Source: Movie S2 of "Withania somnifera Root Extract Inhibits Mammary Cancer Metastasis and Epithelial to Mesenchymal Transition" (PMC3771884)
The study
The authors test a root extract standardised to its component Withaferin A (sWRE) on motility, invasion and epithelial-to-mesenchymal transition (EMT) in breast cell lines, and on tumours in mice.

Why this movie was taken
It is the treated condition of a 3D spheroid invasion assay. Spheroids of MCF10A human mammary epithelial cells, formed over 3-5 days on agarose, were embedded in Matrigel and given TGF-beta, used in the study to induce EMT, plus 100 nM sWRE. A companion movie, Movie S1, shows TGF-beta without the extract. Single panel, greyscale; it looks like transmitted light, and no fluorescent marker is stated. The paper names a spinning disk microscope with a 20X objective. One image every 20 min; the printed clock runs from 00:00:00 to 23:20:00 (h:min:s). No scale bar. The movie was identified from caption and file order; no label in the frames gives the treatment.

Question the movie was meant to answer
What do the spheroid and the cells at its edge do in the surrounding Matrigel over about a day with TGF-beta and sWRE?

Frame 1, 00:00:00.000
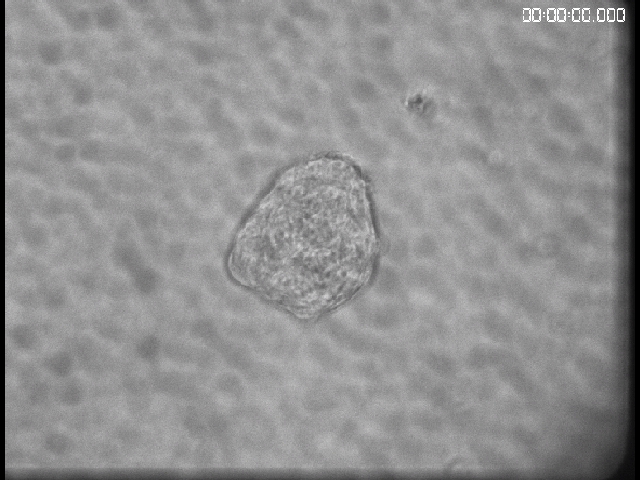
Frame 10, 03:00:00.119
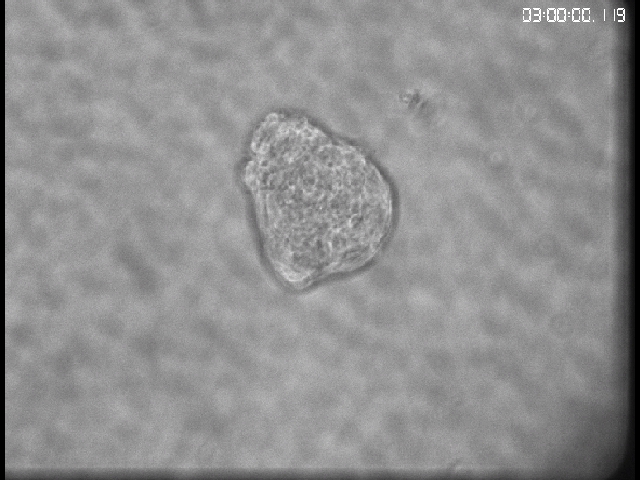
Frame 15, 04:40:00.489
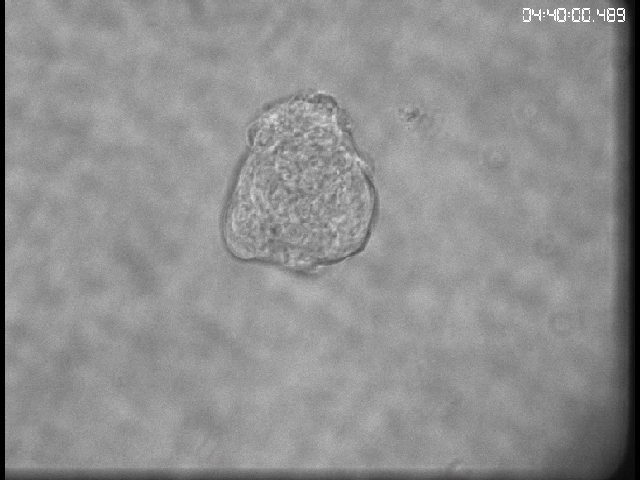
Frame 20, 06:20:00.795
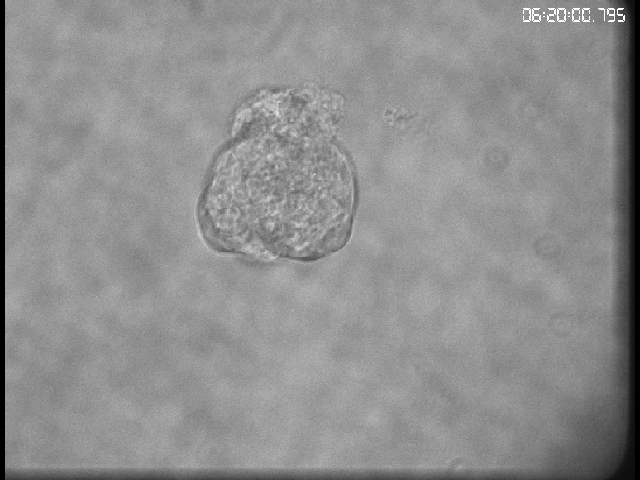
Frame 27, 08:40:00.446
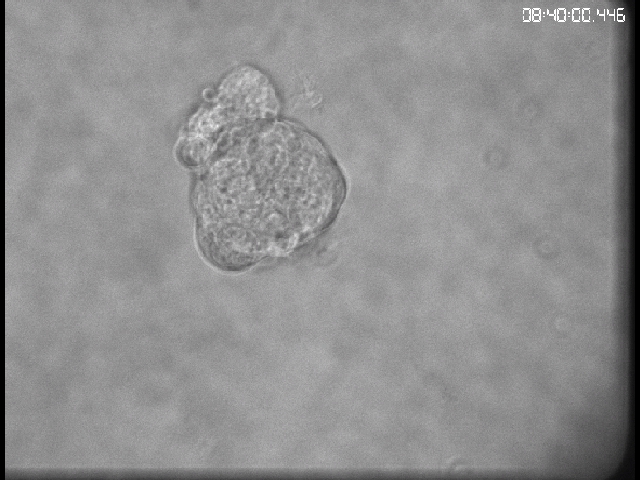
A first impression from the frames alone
Gel coupling seems to switch on: the particle ignores the first turn, then orbits with the later roll. Seen: during the first ~60 degree turn (to 2:40) the particle barely moves. During the long forward roll (about 6:20 to 14:20) it circles the spheroid in the same sense, from one shoulder over the top to the cap side, by very roughly 80-90 degrees, similar to the spheroid's ~100 degrees. It comes closer, then moves outward. Inference: the spheroid first slips in its cavity and later carries a shell of gel or fluid with it. The cause could be new integrin adhesion, deposited matrix, a tether, or gel properties changing over time. The notes mention dragging but not this change in coupling. One particle, partly out of focus, cannot show how far a co-rotating shell extends.

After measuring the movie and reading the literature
Debris follows the spheroid's later turn, not first
In one movie, one speck of debris stays almost still while a cell ball first turns about 55 degrees, follows the reverse turn weakly, and travels round with the later roll; but it is also nearer by then, so the movie cannot tell nearness or local pulling from a real change in the ball's grip on the gel.

The claim is that the gel around a TGF-beta plus extract-treated MCF10A spheroid starts to turn with it only late. It rests on one clump of debris in one movie. The tests it needs, many beads at equal radius early and late with depth, cannot be run on these files, and the one companion movie has no rotation.

What is seen: the spheroid turns about 55 degrees counterclockwise by 2:40, turns back about 40 by 5:00, rests, then rolls forward about 91 by 14:00. In the first turn the debris hardly moves: coupling is -0.02 about the spheroid's centre. In the backward turn, which the first reader passed over, coupling is 0.36 (0.16 in the lab frame). In the forward roll it goes 68 degrees against 70 by frame 36, and 107 against 91 by frame 43. Drift does not explain this. So the change is real for this particle, but it is graded rather than all-or-none.

What is not settled: distance fell together with time (correlation -0.84). About the moving centre, a distance law predicts left-out frames better than a time step; in the lab frame a time step near frame 18 is slightly better. At overlapping distances the lab ratio rises from 0.13 to 0.66, but the centre-based ranges overlap slightly. I therefore cannot separate nearness from a switch, and lean to nearness plus local pulling at about 50%.

Several measurements go against my own reading. A passive sphere would drag the debris too little, and no single distance power fits all windows. Coupling is highest in frames 36-43, when the debris moves outward. The late roll shows no significant frame-by-frame lock. Pulling, a tether or self-movement must be added, and none is seen directly; the approach does begin as a lobe bulges toward the debris.

A rigid shell is unlikely. The debris axis turned clockwise by about 37 degrees while the spheroid turned 30 the other way, and it lengthened; it also moved 15 degrees while the spheroid turned 6.

Limits: early registration is poorer, and late positions are read by eye in a defocused, ring-like object, with disagreements up to 10 pixels.

The paper's returned text reads this movie only as blocked invasion; Fig 4E appears to show another spheroid, and the supplements could not be opened. Beads moving with mammary organoid motion, and less with distance, are published. What is left is a modest single case.

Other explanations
(1) A real change in gel or adhesion coupling with time, about 30%. For: at overlapping distances the lab ratio rises from 0.13 [0.05-0.22] (frames 9-14) to 0.66 [0.50-0.88] (20-26); lab-frame fits put a step at frame 18. Against: centre-based ranges overlap slightly; centre-based fits prefer distance; the second stretch goes nearer; turn direction and surface shape differ; frames 14-20 hold almost no rotation, so the onset cannot be timed.
(2) Rigid co-rotating shell, about 5%. Against: the debris axis turns opposite to the spheroid and the debris moves without it. Caution: the axis is of a deforming, defocused object.
(3) First turn mainly tilt or shape change, about 5% as the whole cause. For: low NCC, cap appearing. Against: frames 3-9 still turn 42 deg in plane with coupling 0.04-0.05.
(4) The object moves by itself, being cellular or tethered to the cap, or identity is lost after frame 26: about 10%. For: it looks ring-like from about frame 33 and outruns the spheroid. Against: the track is continuous, and coupling is already high in frames 20-26.
(5) Stage or focus drift as the cause of the motion: rejected.

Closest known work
Nearest: PMC8115695 (opened, passages): beads around human mammary organoid branches in collagen are pulled inward and relax as cells move back and forth, with plastic change of the matrix; displacement falls with distance. Same: tracers near a mammary cell mass move with its motion and distance matters. Differs: branch-axis pulling in collagen, not tangential drag around a turning spheroid in Matrigel. PMC12714399 (opened, passages): beads around MDCK cysts; higher deformation rates with invasive than rotational phenotypes. PMC6843075 (opened, passages): salivary microstructures spin while laying down basement membrane; beta1-integrin knockdown cuts rotation 84%; the passages describe no outside tracer. PMC10903482 (opened, passages): rotating mammary alveoli. Left as new: only this one sequence, no-follow then follow, in one particle. The mammary acini laminin-assembly paper was not found and remains a lead.

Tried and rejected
Background mottle as a strain map: uninformative. Template tracking beyond frame 21 lost the object. First segmentation leaked in early frames. Per-frame rate lock in the late roll: not significant. Distance law against time step: verdict depends on the reference frame. Movie S1 as control: no rotation. Supplement pages: could not be shown.

